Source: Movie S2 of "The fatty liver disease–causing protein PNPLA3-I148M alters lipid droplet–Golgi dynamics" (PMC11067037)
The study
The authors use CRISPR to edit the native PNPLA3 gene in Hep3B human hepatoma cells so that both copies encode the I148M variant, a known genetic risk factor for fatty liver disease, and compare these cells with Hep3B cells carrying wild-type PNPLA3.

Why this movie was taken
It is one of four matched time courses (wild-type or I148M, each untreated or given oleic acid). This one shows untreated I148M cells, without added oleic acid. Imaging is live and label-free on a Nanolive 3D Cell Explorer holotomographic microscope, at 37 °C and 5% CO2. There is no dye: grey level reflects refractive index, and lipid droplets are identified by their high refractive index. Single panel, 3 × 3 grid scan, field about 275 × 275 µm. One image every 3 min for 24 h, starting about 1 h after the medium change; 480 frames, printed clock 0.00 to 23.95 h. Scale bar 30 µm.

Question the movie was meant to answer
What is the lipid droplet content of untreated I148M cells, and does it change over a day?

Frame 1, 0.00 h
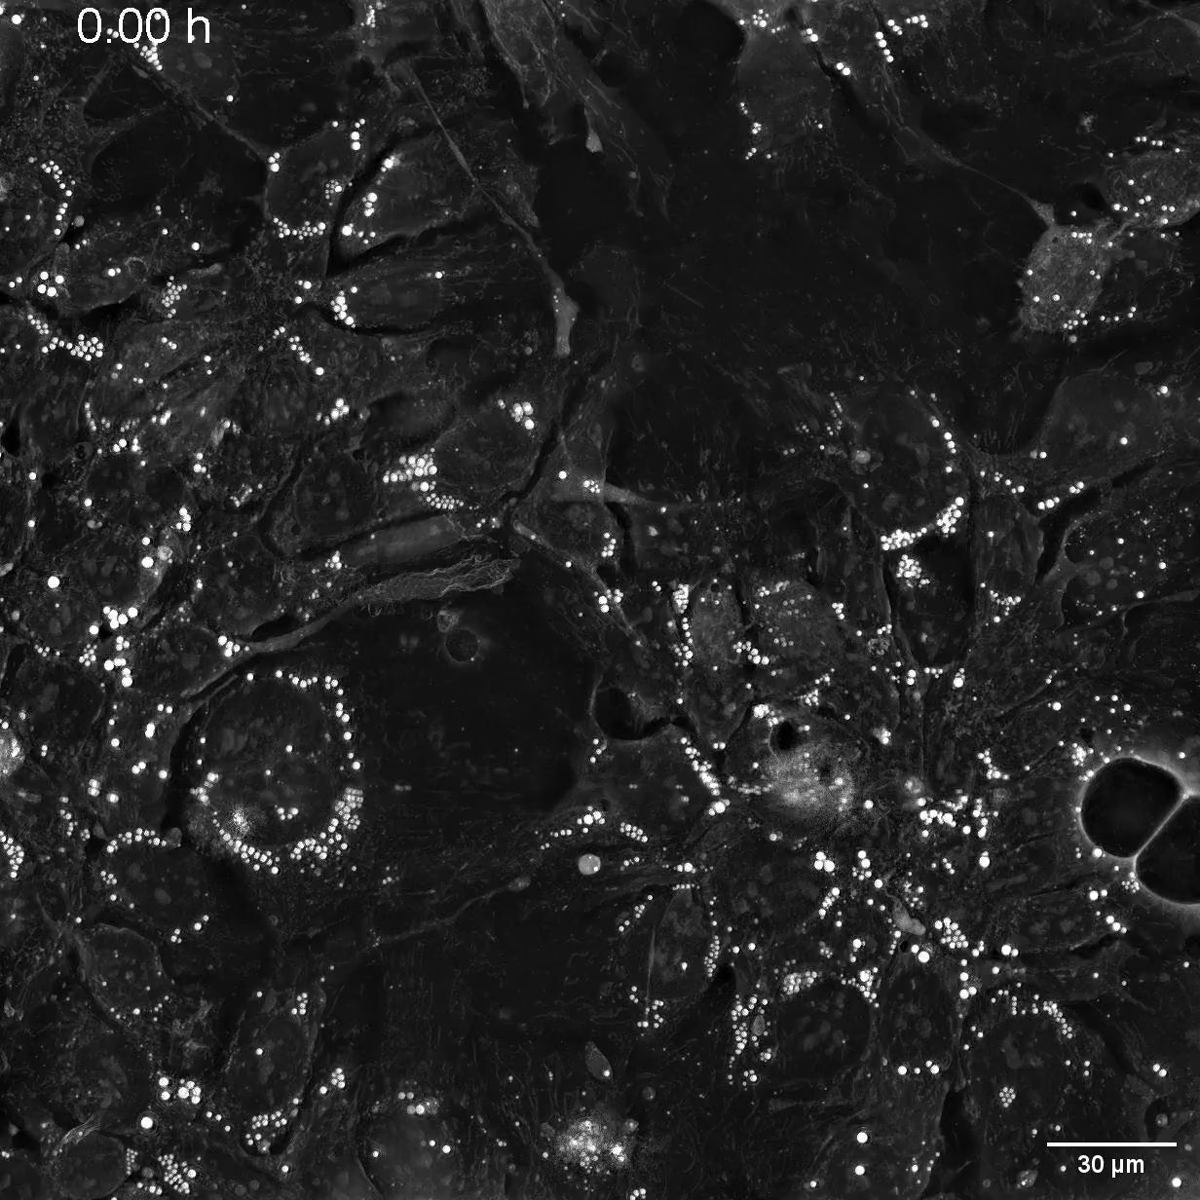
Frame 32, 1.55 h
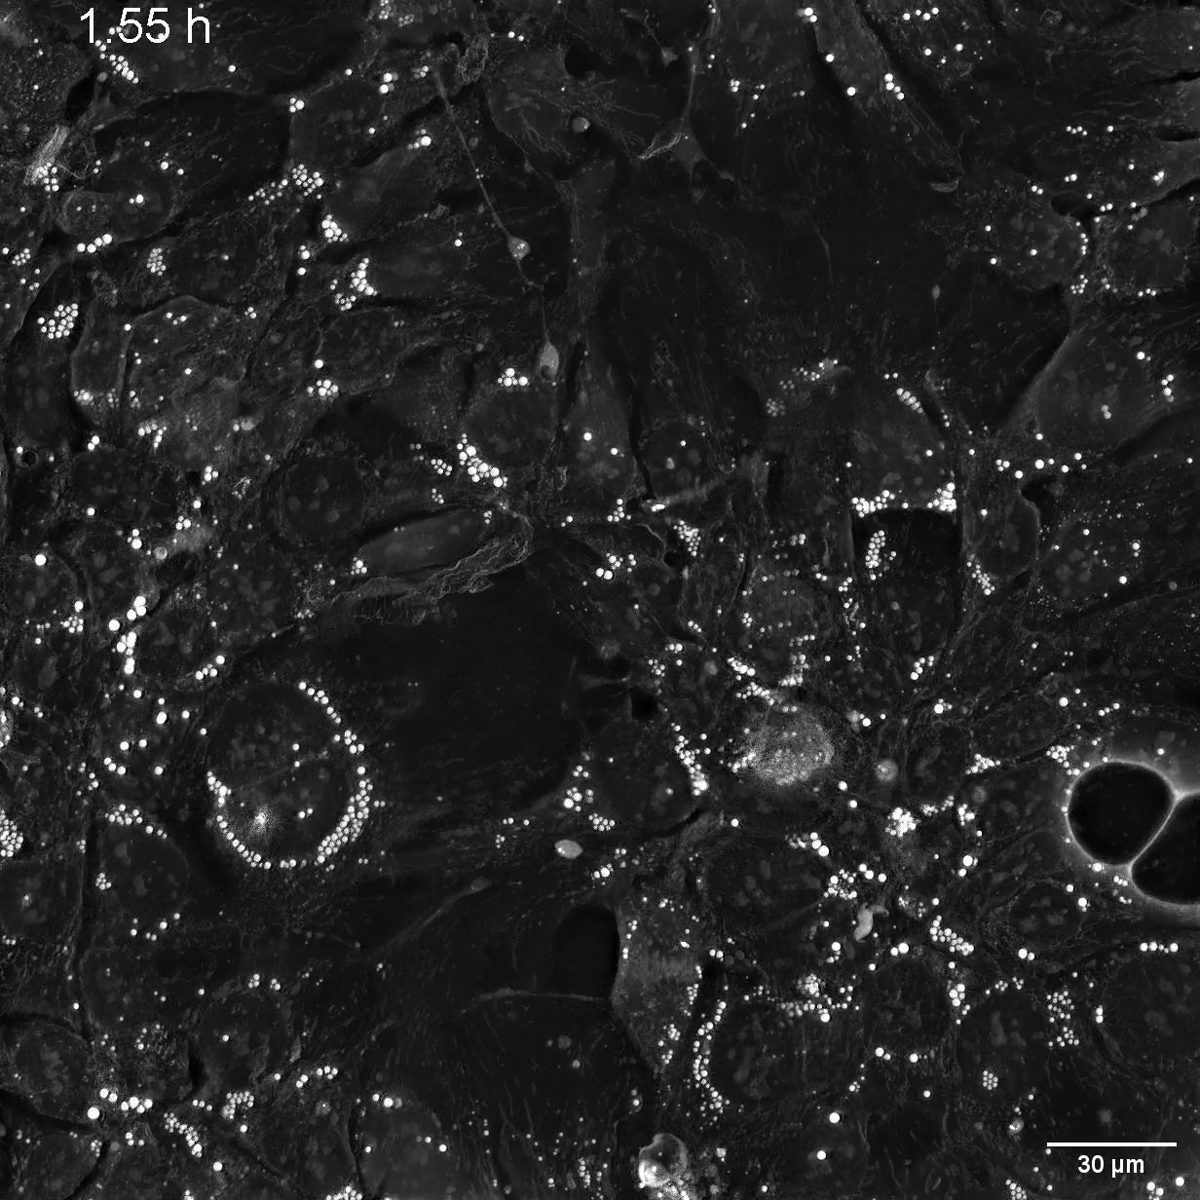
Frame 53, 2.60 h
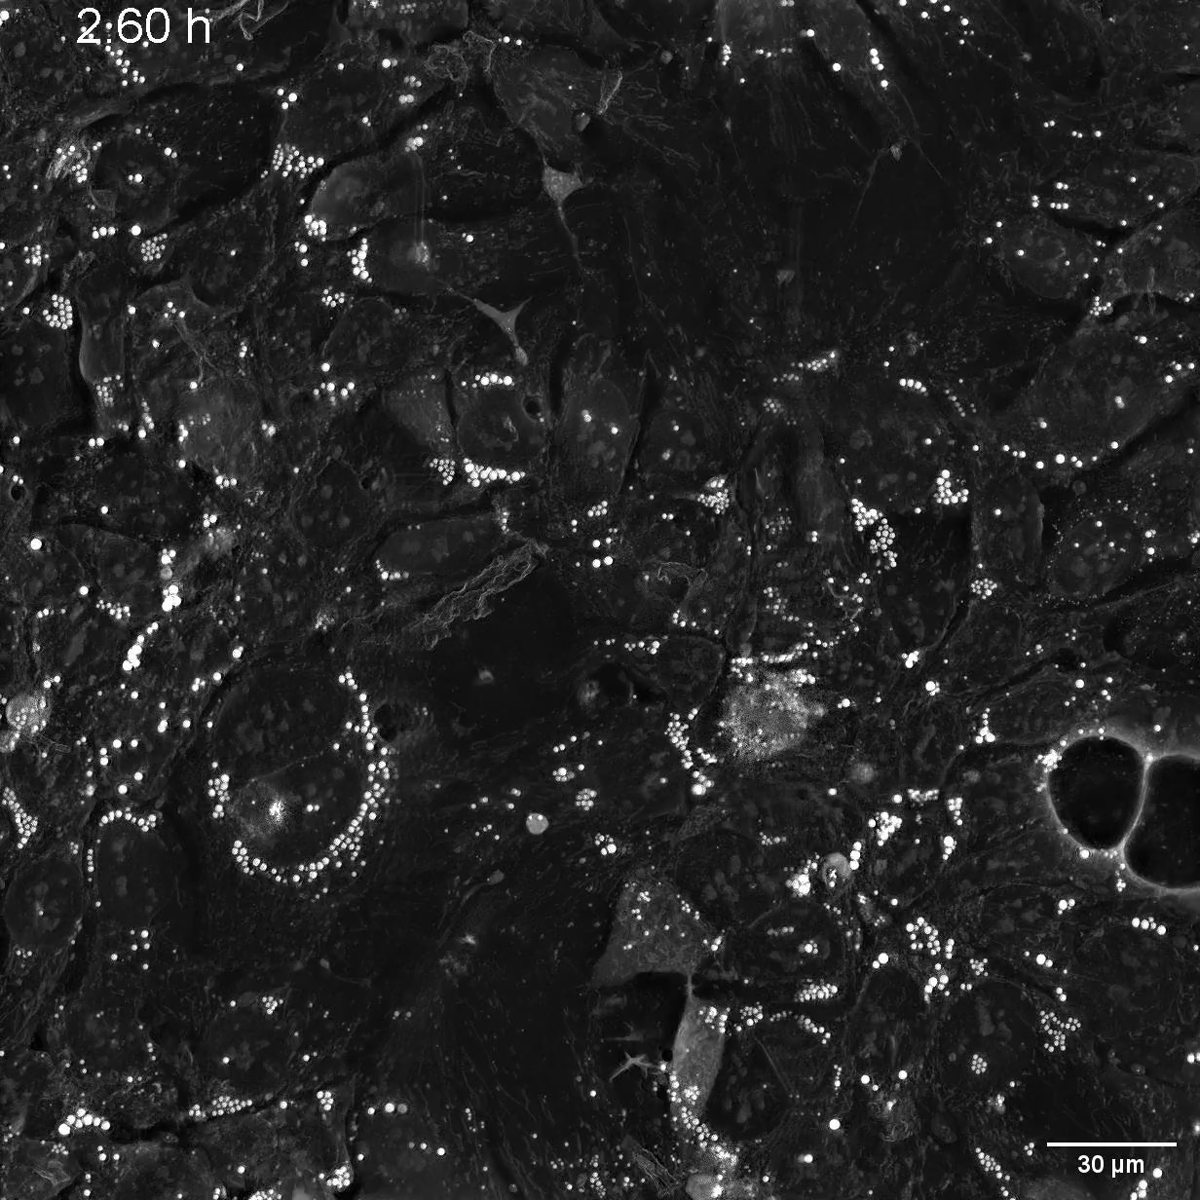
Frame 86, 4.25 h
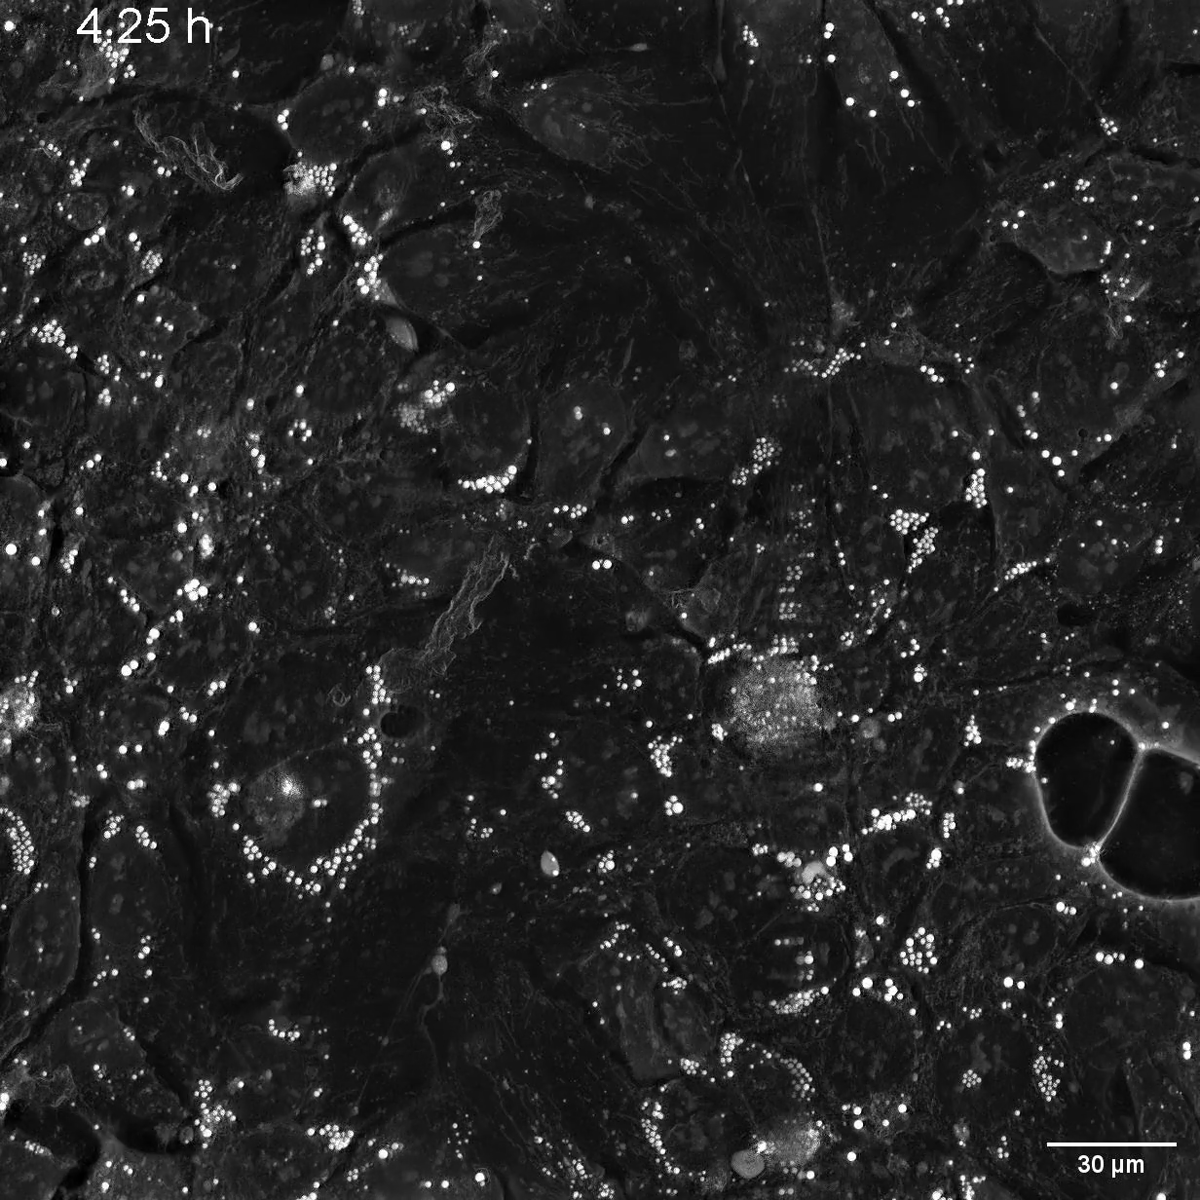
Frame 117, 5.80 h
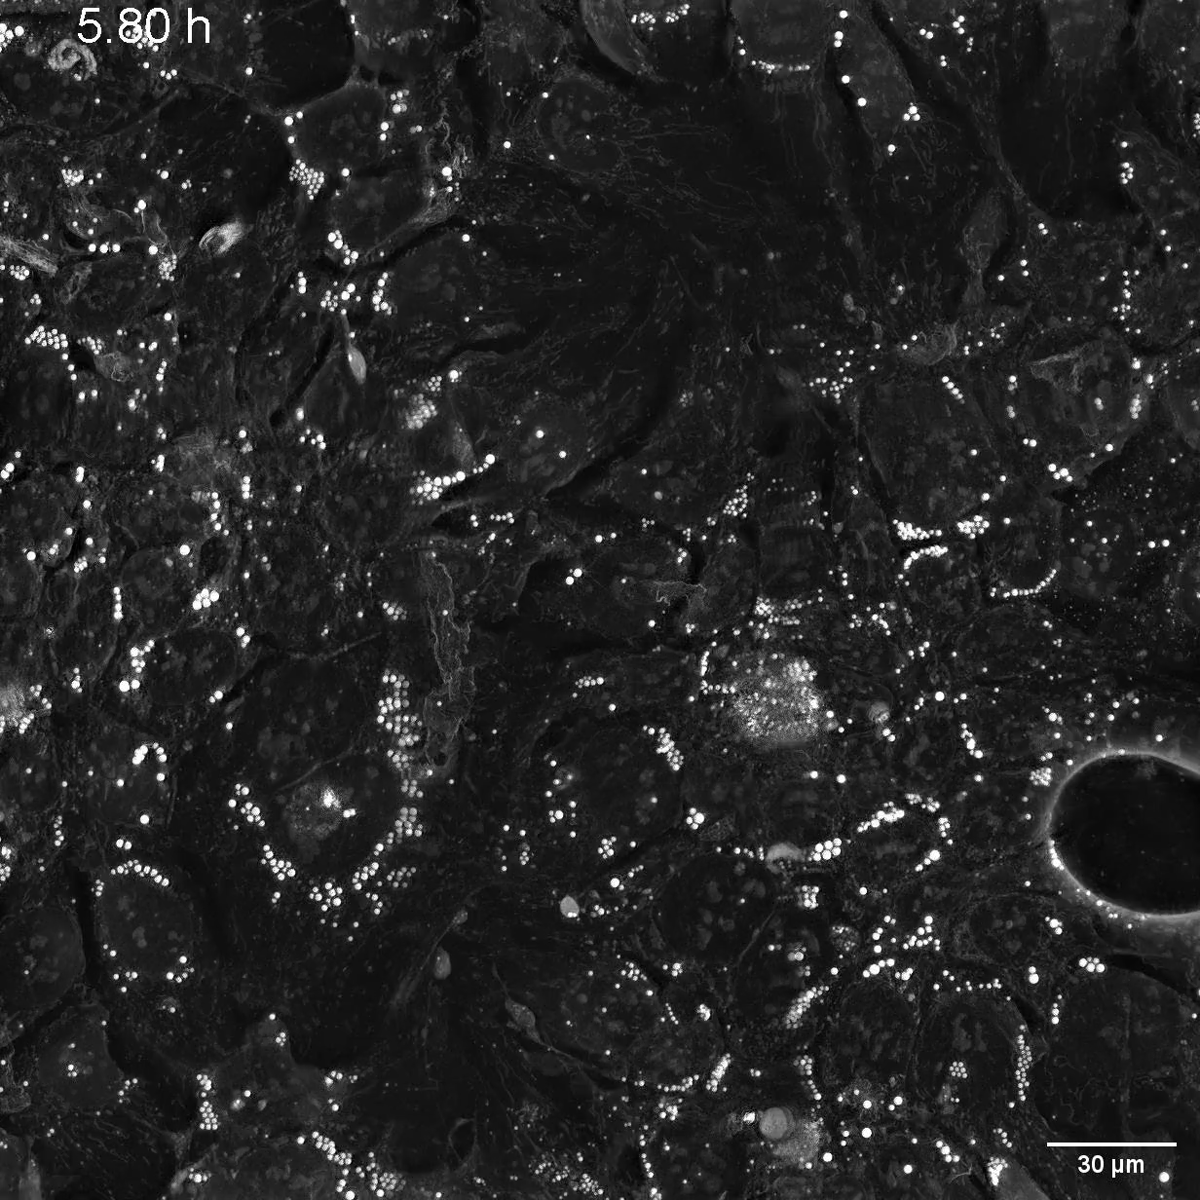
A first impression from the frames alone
Possible cell-in-cell structure in a probably binucleate host, exposed when the host divides. Seen: a granular body with one bright patch lies within the host's droplet ring from the start, keeps its identity after both nucleus-like areas disappear, appears at the lower margin from about 9.1 h as the host rounds, and stands clear as an unspread sphere by 11.5 h. Established: in entosis, living cells can be held inside others, released or killed, and an internalised cell can disturb host cytokinesis and produce binucleate hosts. Inference: the body, the apparent binucleate state and the slow plate stage may be linked, with mitotic rounding helping to release the body. The notes left open whether it lay over or inside the host; simple overlap remains the main alternative.

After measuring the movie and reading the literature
Loose, probably dead cell overlapping a dividing cell
A round granular body that seems to sit inside a large liver-cancer cell and to be freed when that cell divides is most likely a rounded, probably dead cell overlapping it: the body lies across the cell's droplet ring before the division and overlaps droplets again hours later with no division.

No stack or membrane marker is available, so whether the body is inside, above or below cannot be settled; what follows is one body in one host.

A large cell left of centre carries a ring of lipid droplets around two nucleus-like areas, and a granular ball 12-14 µm wide lies within that outline for hours. When the cell divides, the ball comes to lie beside it. The reader asked whether a cell had been held inside and let out as its host rounded.

The ball is real and keeps its bright patch and small dot. Its history, though, fits imprisonment poorly. In the first ten frames it straddles the ring's lower-left arc, with droplets visible across it; the matching drop in grey outside the arc is present but modest. It then lies over the lower nucleus area, which does not become a crescent (by eye).

Nor is there one release. The ball stands almost wholly outside at frames 194-202 and is then overlapped twice more: by the respreading daughter at frames 203-230, and at frames 390-466 by the same droplet cluster, with no division in progress; droplets within its outline rise from none to ten. In between it ranges over about 34 x 13 µm, its patch turning, and it never spreads.

An entotic cell usually sits in a wide vacuole that bends the host nucleus. Around the ball grey falls straight to cytoplasm, and no dark border appears in 5 of 5 frames, while the same search finds one around a core in Movie S3. A tight vacuole would escape it.

Comparable bodies rove over cells in 2 of 3 other movies: one in S4, one, larger, in wild-type S1. They show that neither the variant nor a dividing host is needed for such a body to lie over cells.

Some measurements do not help this reading. Before division the ball broadly travels with the host: net shift against the nucleus about 3.5 µm over five hours. It appears outside just as the host rounds. And the host's mitosis was slow, about 2 h against 1.0 and 0.65 h in two neighbours, though both daughters separated and doubled chromosomes would explain it.

Entosis is known in Hep3B, and retention and release in dividing hosts is known in mouse progenitors. The source paper does not mention these bodies in the passages, Figs 1, 2 and 4 or appendix legends examined.

I conclude that an overlapping, probably dead cell is the likeliest reading. Death and position outside the membrane are inferred.

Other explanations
1. Cell-in-cell (entosis or engulfment), released at mitosis: about 0.07. For: about 7 h within the outline, moving broadly with the host; host apparently binucleate; Hep3B can perform entosis (PMC10787830). Against: position across the ring at the start, no lucent vacuole, no crescent nucleus, later overlap without mitosis. 
2. Pocket of the host surface or an early engulfed corpse later shed: about 0.07. Would explain the joint travel; no membrane visible. 
3. Body beneath rather than above the host: a form of overlap, not excluded. It looks dimmer at frames 194-200 (about 35 against 70 grey at 4 µm), which hints at a height change without direction. 
4. Stitching or duplicate frames: about 0.01. 
5. Link between body and slow mitosis or two nuclei: untestable with one host; doubled chromosome content is a sufficient alternative. The 2.05 h against 1.0 and 0.65 h is in the direction the first reader expected, but n is 1 against 2.

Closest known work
PMC9816111 (opened, passages), nearest to the proposed reading: cells engulfed, retained and released in dividing Pals1-mutant progenitors, mitosis 76 against 55 min, with membrane and DNA markers. Left as new if the reading were right: only the release of an inner cell in unstressed Hep3B, and that is not shown. PMC10787830 (opened, passages): entosis in Hep3B after starvation, detachment or Rnd3 silencing, shown by actin, beta-catenin and nuclear deformation; same line, but no enclosure or nuclear deformation here. PMC5505699 (opened, passages): mitosis of the inner cell drives entosis, inner cells mostly die, hosts more often multinucleate; here the outer cell divides. PMC7563411 (opened, passages): crescent host nucleus and large vacuole as criteria, live escape possible; neither criterion seen here. PMC10563152 (abstract only): apoptotic bodies detected without label, the ordinary class this probably belongs to.

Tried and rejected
Co-movement test of body against host parts: does not discriminate, and the net shift before division is small. Sector grey test for the start position: modest. Radial brightness as a height test: undecided. Disc tracking through frames 170-230: unreliable under droplets, so positions there are by eye. Mitosis timing: longer in the host, too few cells and ploidy confounds. S3 core in a fluid-filled cell as a possible true cell-in-cell: may be a single swelling, dying cell; used only as a visible control.

